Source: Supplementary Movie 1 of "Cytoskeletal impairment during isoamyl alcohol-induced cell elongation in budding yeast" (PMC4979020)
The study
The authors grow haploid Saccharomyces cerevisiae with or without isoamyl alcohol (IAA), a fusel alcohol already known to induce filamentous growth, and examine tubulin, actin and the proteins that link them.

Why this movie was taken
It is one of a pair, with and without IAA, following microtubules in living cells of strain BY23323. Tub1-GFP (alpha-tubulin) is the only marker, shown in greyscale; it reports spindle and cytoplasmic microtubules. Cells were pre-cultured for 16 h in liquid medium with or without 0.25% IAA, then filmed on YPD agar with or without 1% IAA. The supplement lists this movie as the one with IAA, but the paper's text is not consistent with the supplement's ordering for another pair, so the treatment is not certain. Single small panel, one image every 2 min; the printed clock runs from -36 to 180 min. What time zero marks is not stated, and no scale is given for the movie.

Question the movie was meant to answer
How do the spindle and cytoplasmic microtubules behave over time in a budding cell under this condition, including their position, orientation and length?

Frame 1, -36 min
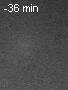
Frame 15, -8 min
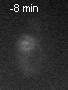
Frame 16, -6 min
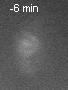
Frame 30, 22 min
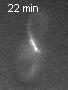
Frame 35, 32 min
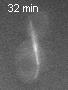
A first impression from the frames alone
The cell listed as isoamyl alcohol-treated completes two orderly divisions and makes rounded buds, so the treatment label may be swapped. The frames show the mother align, elongate and disassemble a spindle twice (about 24-44 min and 144-160 min), leaving separate arrays in mother and bud each time. No bud looks filamentous. Earlier work links isoamyl alcohol to delayed nuclear division and elongated growth through Swe1. My earlier comparison found the paired movie's spindle short and confined to the mother beside a long bud. Inference: either the labels are exchanged or this cell escaped or adapted to the drug. The roughly two-hour interval between anaphases is slow for rich medium and leaves room for a mild effect or light stress.

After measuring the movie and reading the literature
Movie labels swapped: this is the untreated cell
The yeast cell listed as treated with isoamyl alcohol divides normally because it is the untreated control: all 20 panels of the paper's own "-IAA" row in Figure 4A match this movie, and the supplementary list has treated and untreated movies the wrong way round.

The first reader saw a cell listed as alcohol-treated divide like a healthy one and suspected swapped labels. Two tests could not be made: acquisition records are not public, and figures could be compared with movies only by eye. Within those limits the suspicion is supported.

In the pixels, one mother divides twice. A short spindle swings near the neck, meets a microtubule reaching into the bud, lines up, lengthens from about 16 px at 20-22 min to 29-41 px at 28-38 min and is gone by 40-44 min. A second spindle forms, signal spans mother and left-hand bud at 144-148 min, and separate arrays are visible by 170-172 min; this division is blurred, clipped and partly off the frame. The first daughter is oval, axis ratio about 1.4. The second bud is cropped and cannot be scored. Because the paper's means are about 1.2 and 2.3 in another strain, shape alone does not settle treatment.

The paper's figures do. All 20 panels of Figure 4A "-IAA" match Movie 1 on the same clock, down to the blurred panel at 28 min and the downward microtubule at 60 min. All 20 "+IAA" panels match Movie 2. The Kar9 pair (Movies 5, 6) matches Figure 6A on the same clock, and the text cites Movie 6 for elongated cells. For Bud6, Movie 3 matches "-IAA". Movie 4 looks like the "+IAA" cell, but its events come roughly 24-30 min later than in the figure, so that match is weaker. In 3 of 3 pairs checked, the supplement's list says the opposite of the figures.

Seen: the conflict between list and figures. Inferred: that the list is wrong. An escaped treated cell would not explain the same frames being printed as untreated. S7-S10 were not checked.

Against an overly neat contrast, Movie 2's spindle is not static: it reaches 28 px at its own scale, occasionally touches the neck and shrinks by 170 min. I therefore do not use spindle length to prove treatment.

The two-hour interval comes from one cell; light, temperature or strain could explain it. BY23323 carries nud1-44 and SPC42-tem1-3, and nud1-44 is reported to disturb spindle position. That is untested here.

The nearest paper is the source itself, which prints this cell as its untreated example. What remains is a practical warning: treat Movies 1, 3 and 5 as controls and 2, 4 and 6 as treated. There is no new biology.

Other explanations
(1) Figures mislabelled and supplement right (about 1%): would need Figs 4A, 4B, 6A and the text on Movie 6 to be wrong together; elongated cells with alcohol are also shown in Figs 1C, 3 and 5.
(2) Treated cell that escaped or adapted (about 1%): possible in principle, since some treated cells keep normally oriented elongated microtubules (Fig 3A), but it does not explain the same 20 frames being printed as -IAA.
(3) Mild drug effect behind the 120 min interval: one interval, not needed; light, unstated filming temperature and the strain's nud1-44 and SPC42-tem1-3 alleles are equally possible and untested.
(4) Files exchanged at upload rather than a legend error: not separable for Tub1 and Bud6; for Kar9 the text agrees with the posted file order, which favours a legend error. Either way this cell is the one printed as -IAA.

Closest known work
PMC4979020 (source, opened): nearest; same cell, printed as -IAA in Fig 4A. What is left: the label conflict is not mentioned in the parts of the text I read, and the second division is not plotted. Neither is new biology.
PMC7889121 (opened): review citing Martinez-Anaya 2003, in which isoamyl alcohol delays nuclear division through Swe1; same drug, no such time-lapse. The 2003 paper was not found.
PMC8750578 (opened): nud1-44 disturbs astral microtubules and spindle position; relevant to the strain, no alcohol.
PMC4450052 (opened): spindles are misoriented in most mitotic exit network mutants; strain background only.

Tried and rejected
Escape or adaptation: rejected by the figure match. The 120 min interval as a drug effect: unsupported, one cell. Bud shape as proof of treatment: inconclusive (1.4-1.6 lies between the paper's two means). Pixel-to-micrometre conversion: not used; Fig 4A's bar would make the mother only about 4 um long. Mother outline before 170 min: unstable from spindle glare. Automatic spindle length after 148 min: unusable, it switches to the first daughter or the frame edge. Maximum spindle length as a contrast between movies: weak, because Movie 2 also reaches 28 px at its own pixel scale, and 7 of its 130 sharp frames have a spindle end just past my estimated neck position (x>52, at most 56); its bar shrinks to about 5 px by 170 min, so it is not simply static. Numerical figure-to-movie correlation: not possible. Two extra folders (other9, other10) look like the Bim1 pair; file names unconfirmed, not counted.

